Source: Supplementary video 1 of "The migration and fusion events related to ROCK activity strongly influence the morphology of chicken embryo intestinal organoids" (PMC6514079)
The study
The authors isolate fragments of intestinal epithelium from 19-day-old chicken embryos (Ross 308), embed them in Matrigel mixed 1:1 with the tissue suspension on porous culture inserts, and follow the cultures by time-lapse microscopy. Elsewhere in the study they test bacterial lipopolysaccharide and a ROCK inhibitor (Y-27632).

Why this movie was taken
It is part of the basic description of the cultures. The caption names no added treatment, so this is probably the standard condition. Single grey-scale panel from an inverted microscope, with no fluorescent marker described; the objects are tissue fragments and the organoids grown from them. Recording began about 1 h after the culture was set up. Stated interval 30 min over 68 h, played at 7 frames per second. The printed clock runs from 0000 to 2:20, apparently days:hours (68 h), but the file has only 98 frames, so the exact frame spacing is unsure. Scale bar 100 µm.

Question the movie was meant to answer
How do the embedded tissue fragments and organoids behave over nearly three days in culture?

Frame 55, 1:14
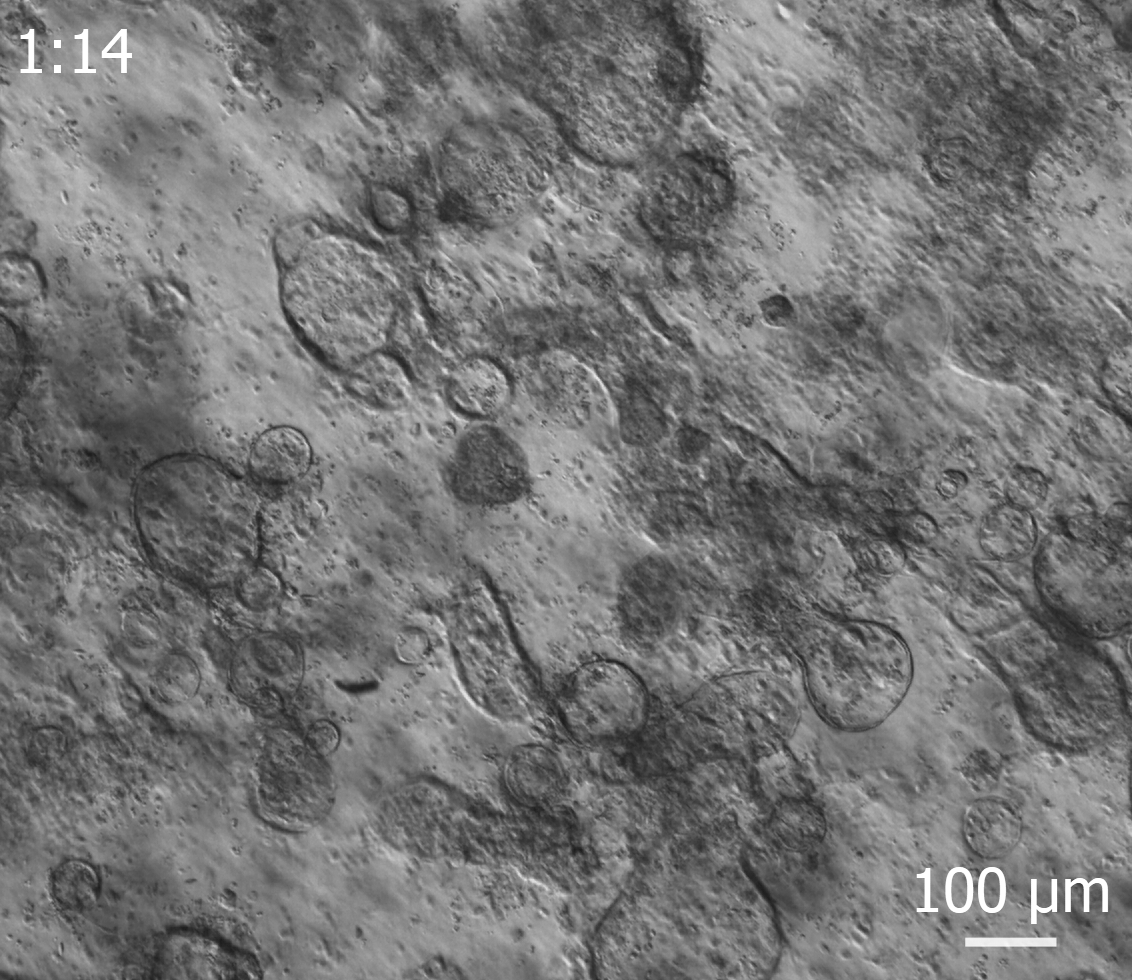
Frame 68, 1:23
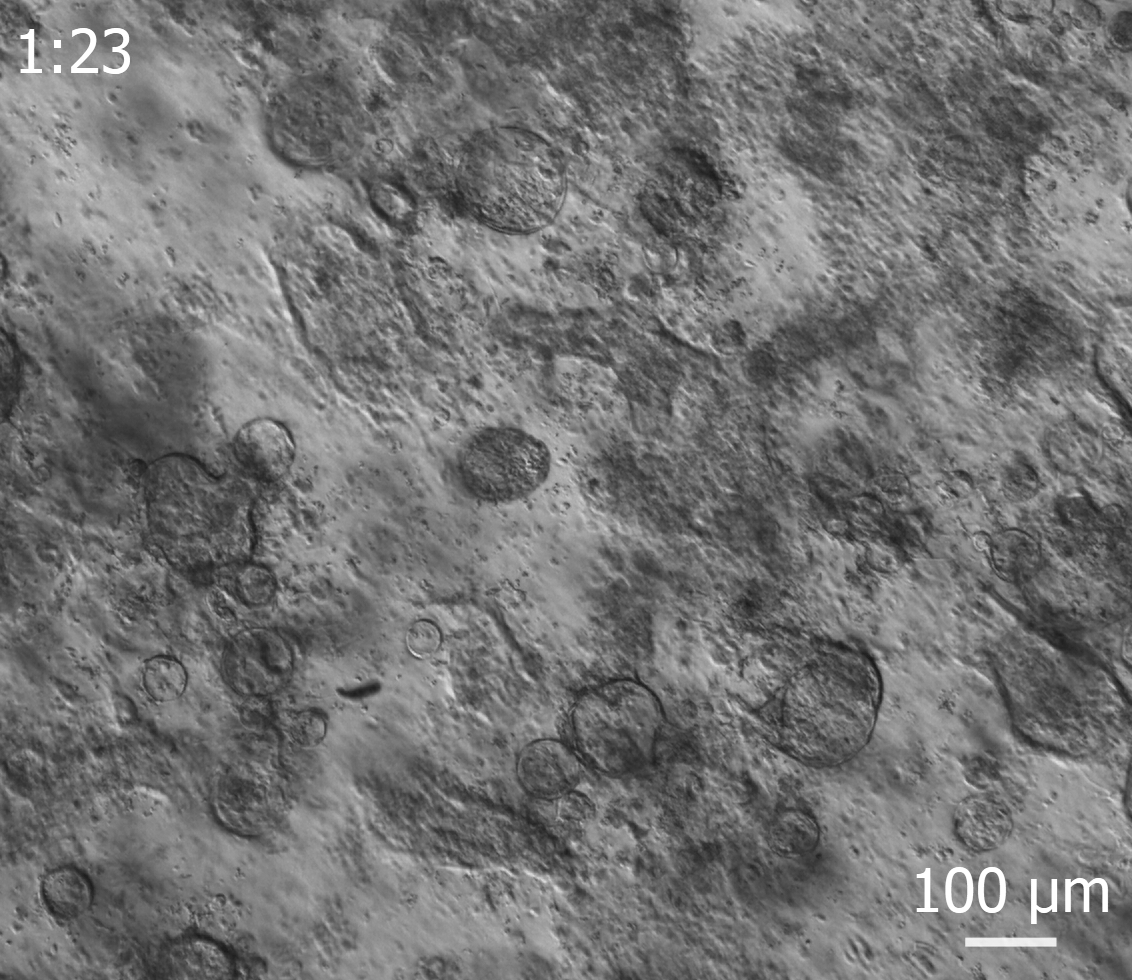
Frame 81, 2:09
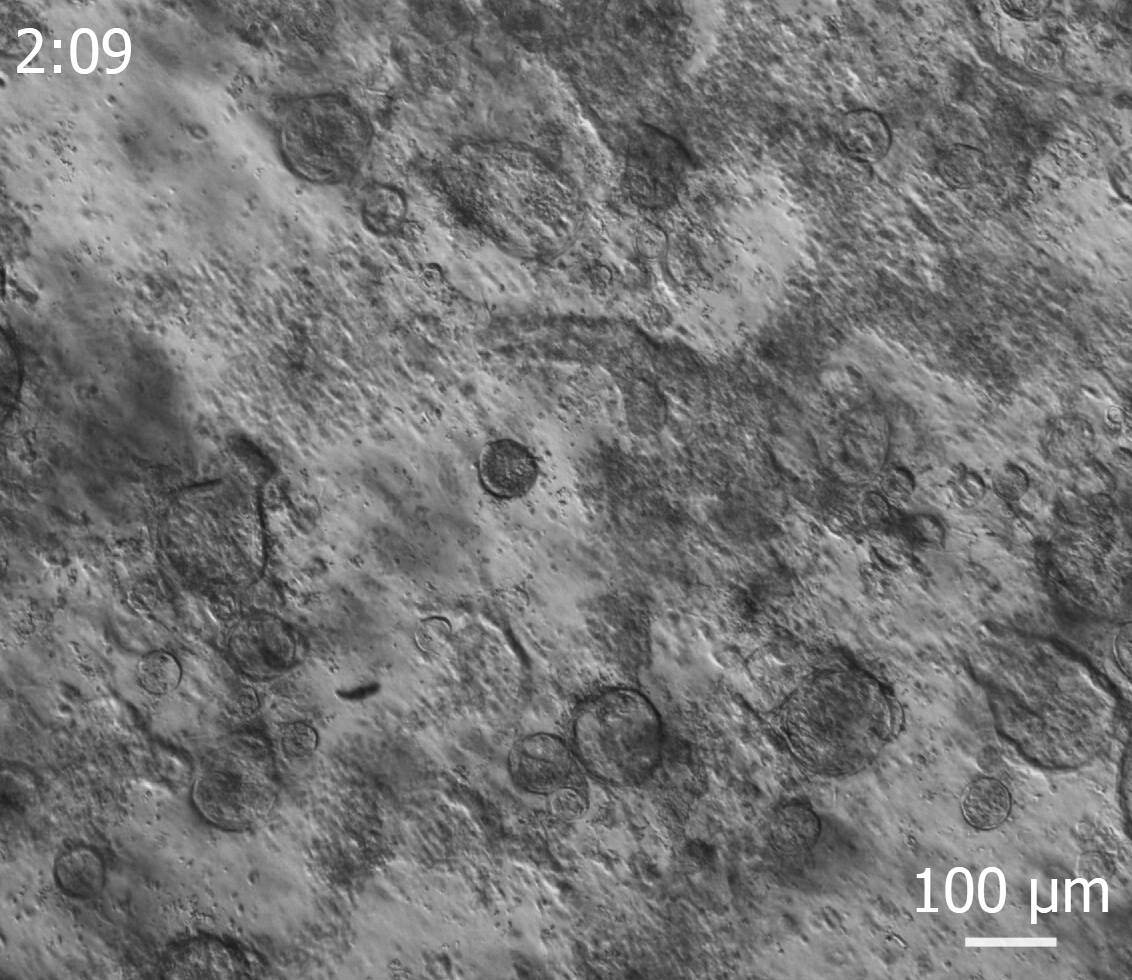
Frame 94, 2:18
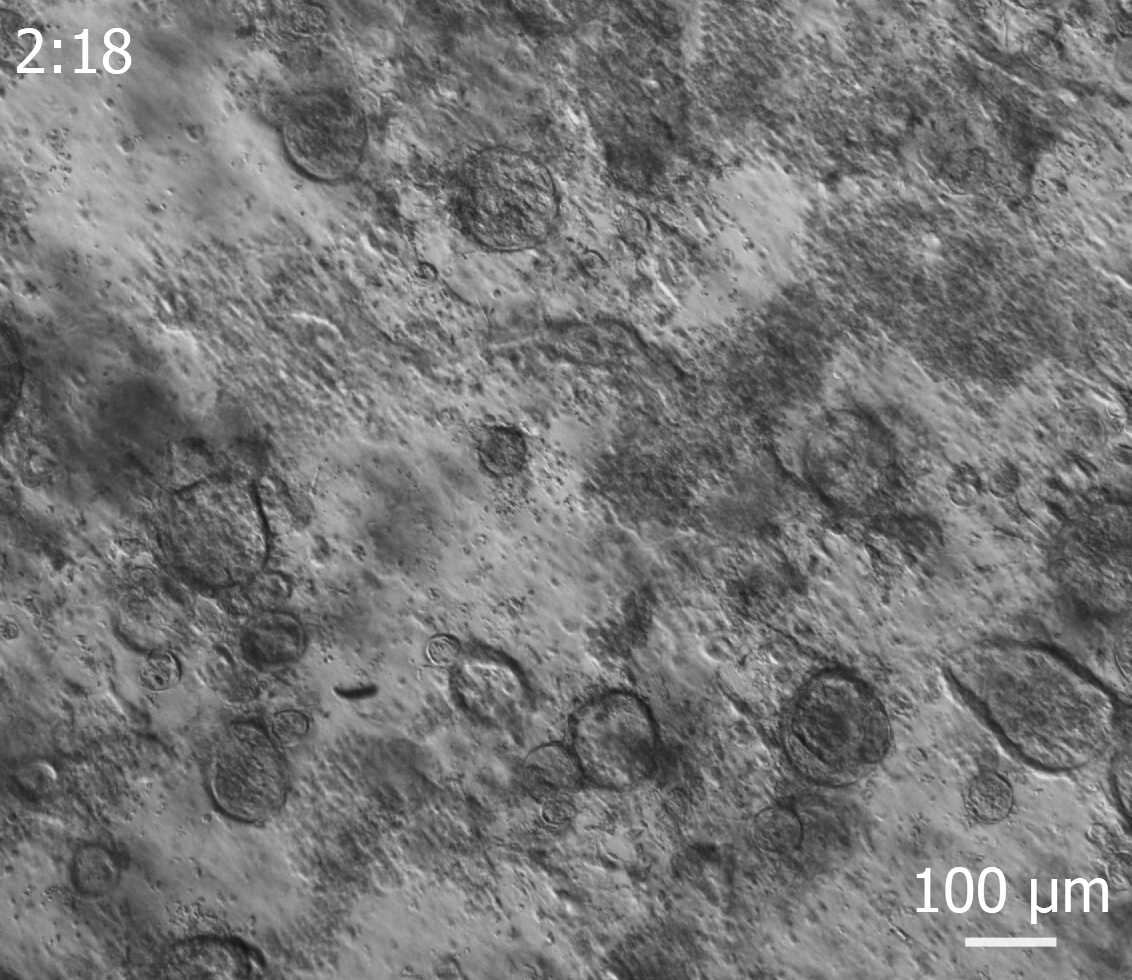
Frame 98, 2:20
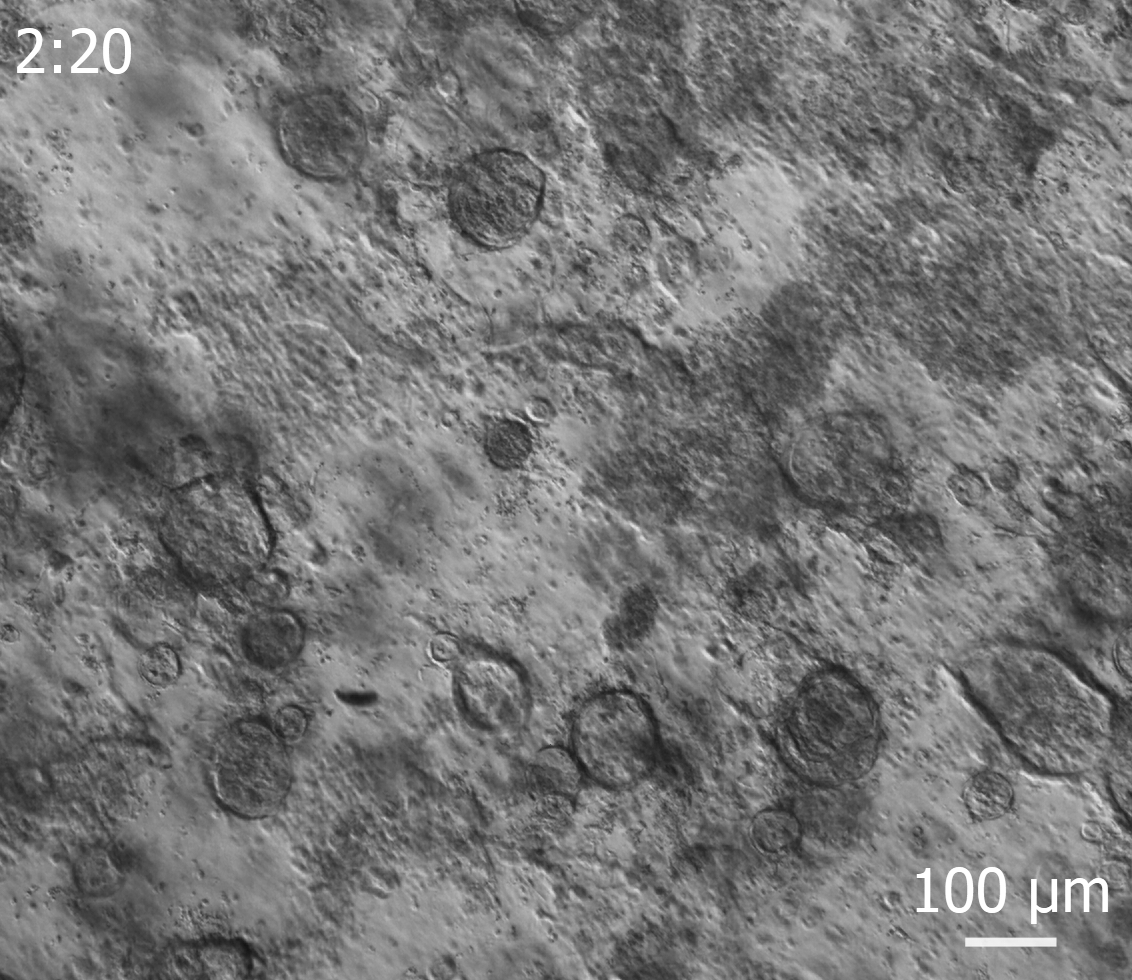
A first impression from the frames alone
A ringed body reappears at the site where a large cyst opened about a day earlier. The large cyst deflates at 1:08-1:11 and is only an arch at 1:13, then a cord in granular tissue. From about 2:06-2:11 a rounded, ringed outline with granular contents grows clearer and persists to 2:20. Its centre lies almost where the lost cyst was, and its size is broadly similar. The notes record both the loss and the ring but do not connect them. Inference: opened epithelium may have stayed in place as a sheet and re-closed, so opening would be a reversible state and not death. Known background: intestinal epithelial sheets can fold and reseal into cysts. A different organoid drifting into focus from another depth is the main alternative.

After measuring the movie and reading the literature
New ring forms beside the collapsed cyst
One gut cyst from a chick embryo collapses and a ring later sharpens nearby, but the ring lies mostly on the outer side of the collapsed wall and two separate bodies are seen there first, so the movie does not show an opened cyst closing again.

What cannot be tested comes first: without a z-stack or labelled cells, the origin of the ring's cells is unknown, and automatic tracking failed its own placebo. What follows concerns one event in one movie.

Both parts of the observation are in the pixels. A cyst about 155 µm wide at frame 40 moves left, narrows, deflates and is an arch at 53 and a cord at 54-58. Later a closed outline of about 80 to 125 µm persists from frame 80 to 98. The field is steady.

Whether they share a site depends on when one looks. I traced the cyst's upper wall in frames 44-59 and laid the later ring over it. At frames 44-48 the ring's centre lies inside the cyst or on its wall, which favours the first reader. From 49 to 59 it lies outside, in 11 of 11 frames for the ring as first seen and 10 of 11 for its final form. At 51-53, 73-99% of the ring's area is beyond the wall, at 27-43 px for its centre. So the cyst had withdrawn from most of this spot before it opened.

Other bodies were at hand. A blurred disc lies to the upper right from at least frame 34, before the collapse, and by eye shifts 85-90 µm toward the site in about 8 h, with its identity uncertain at 66-70. A dark patch is already outside the wall at 51-53, and a granular body is visible there by 61-66. At 75-79 two lobes with a partition precede the single ring. Fusion, rather than overlap in depth, is inference. Against this reading, backward tracking did not lead to the disc, sharpness showed no arrival in focus, and satellite cysts tethered to the old cyst touch the ring.

Elsewhere, 0 of 3 movies showed an opened cyst re-forming in sampled frames. The single clear collapse, in video 3, persists as a granular body and then disperses.

The paper reports migration at 10-20 µm/h and frequent fusion, some in 2-day cultures. Its Fig. 1a ends at 23 h and Supplementary figure 1 concerns video 3. Reversible collapse is known in other organoids.

Verdict: loss and ring confirmed; shared site only partly; re-closing not supported and not excluded (about 10%). Neighbouring bodies gathering beside the collapsed wall is the best reading, about 65%, with some contribution from the cyst's remnants at about 20%.

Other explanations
1) The opened cyst's own sheet re-closes as the ring: about 10%. For: the cyst covered part of this site at frames 44-48; its wall lingers as a cord to about 59. Against: 73-99% of the ring area is outside the wall at 51-53; two separate bodies come first. Not excluded: a sheet could move or fold back between 59 and 75 unseen.
2) Mixed origin, with the tethered neck and small satellite cysts adding cells: about 20%. For: satellites at (870-900,480-530) persist and touch the ring. Against: most remain separate circles to about frame 92.
3) Noise, drift, frame splicing or another cause: about 5%. Drift is under 0.5 px and the ring persists about 20 frames. The file probably lacks some frames of the 30 min series (inference: 98 frames for 68 h), which could hide fast steps but does not create the ring.

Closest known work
Nearest opened: PMC6514079 (source): same cultures, migration and fusion. Left as new: only that, in 1 event, neighbours seem to gather beside a collapsed cyst, which is a minor instance of what it reports.
Nearest opened for reversible collapse: PMC7903752 (passages): pancreas and cholangiocarcinoma organoids inflate, suddenly collapse to about initial size and expand again. Differs: other tissue, same organoid followed. Left as new if re-closing were true: a chicken cyst flattening and re-forming after about a day; not shown here.
PMC6391775 (passages opened): human enteroids evert as a unit on a thin matrix layer; embedded ones do not.
PMC6021282 (passages opened): chicken organoids fuse in hanging drops; no collapse in passages returned.
PMC4149355 and PMC7979936 (search openings only): MDCK sheets fold into lumens; inside-out chicken enteroids.
Sebrell et al. 2018: not found in searches; known only through the source paper.

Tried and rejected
Template tracking: forward from the disc agreed with the eye only to about frame 66, then held the edge of the clear area; backward from the ring stayed near the ring site to about frame 54 and did not lead to the disc; the background placebo scored as high, so neither direction counts. Kymograph and low-pass sheets: too crowded. Texture segmentation in video 3: missed the visible contraction, areas discarded. Local sharpness: no focus signature at the ring site. My earlier wording that the ring centre was about 50 px outside at frame 52 was an eye estimate; the trace gives 31-43 px depending on which ring is used.

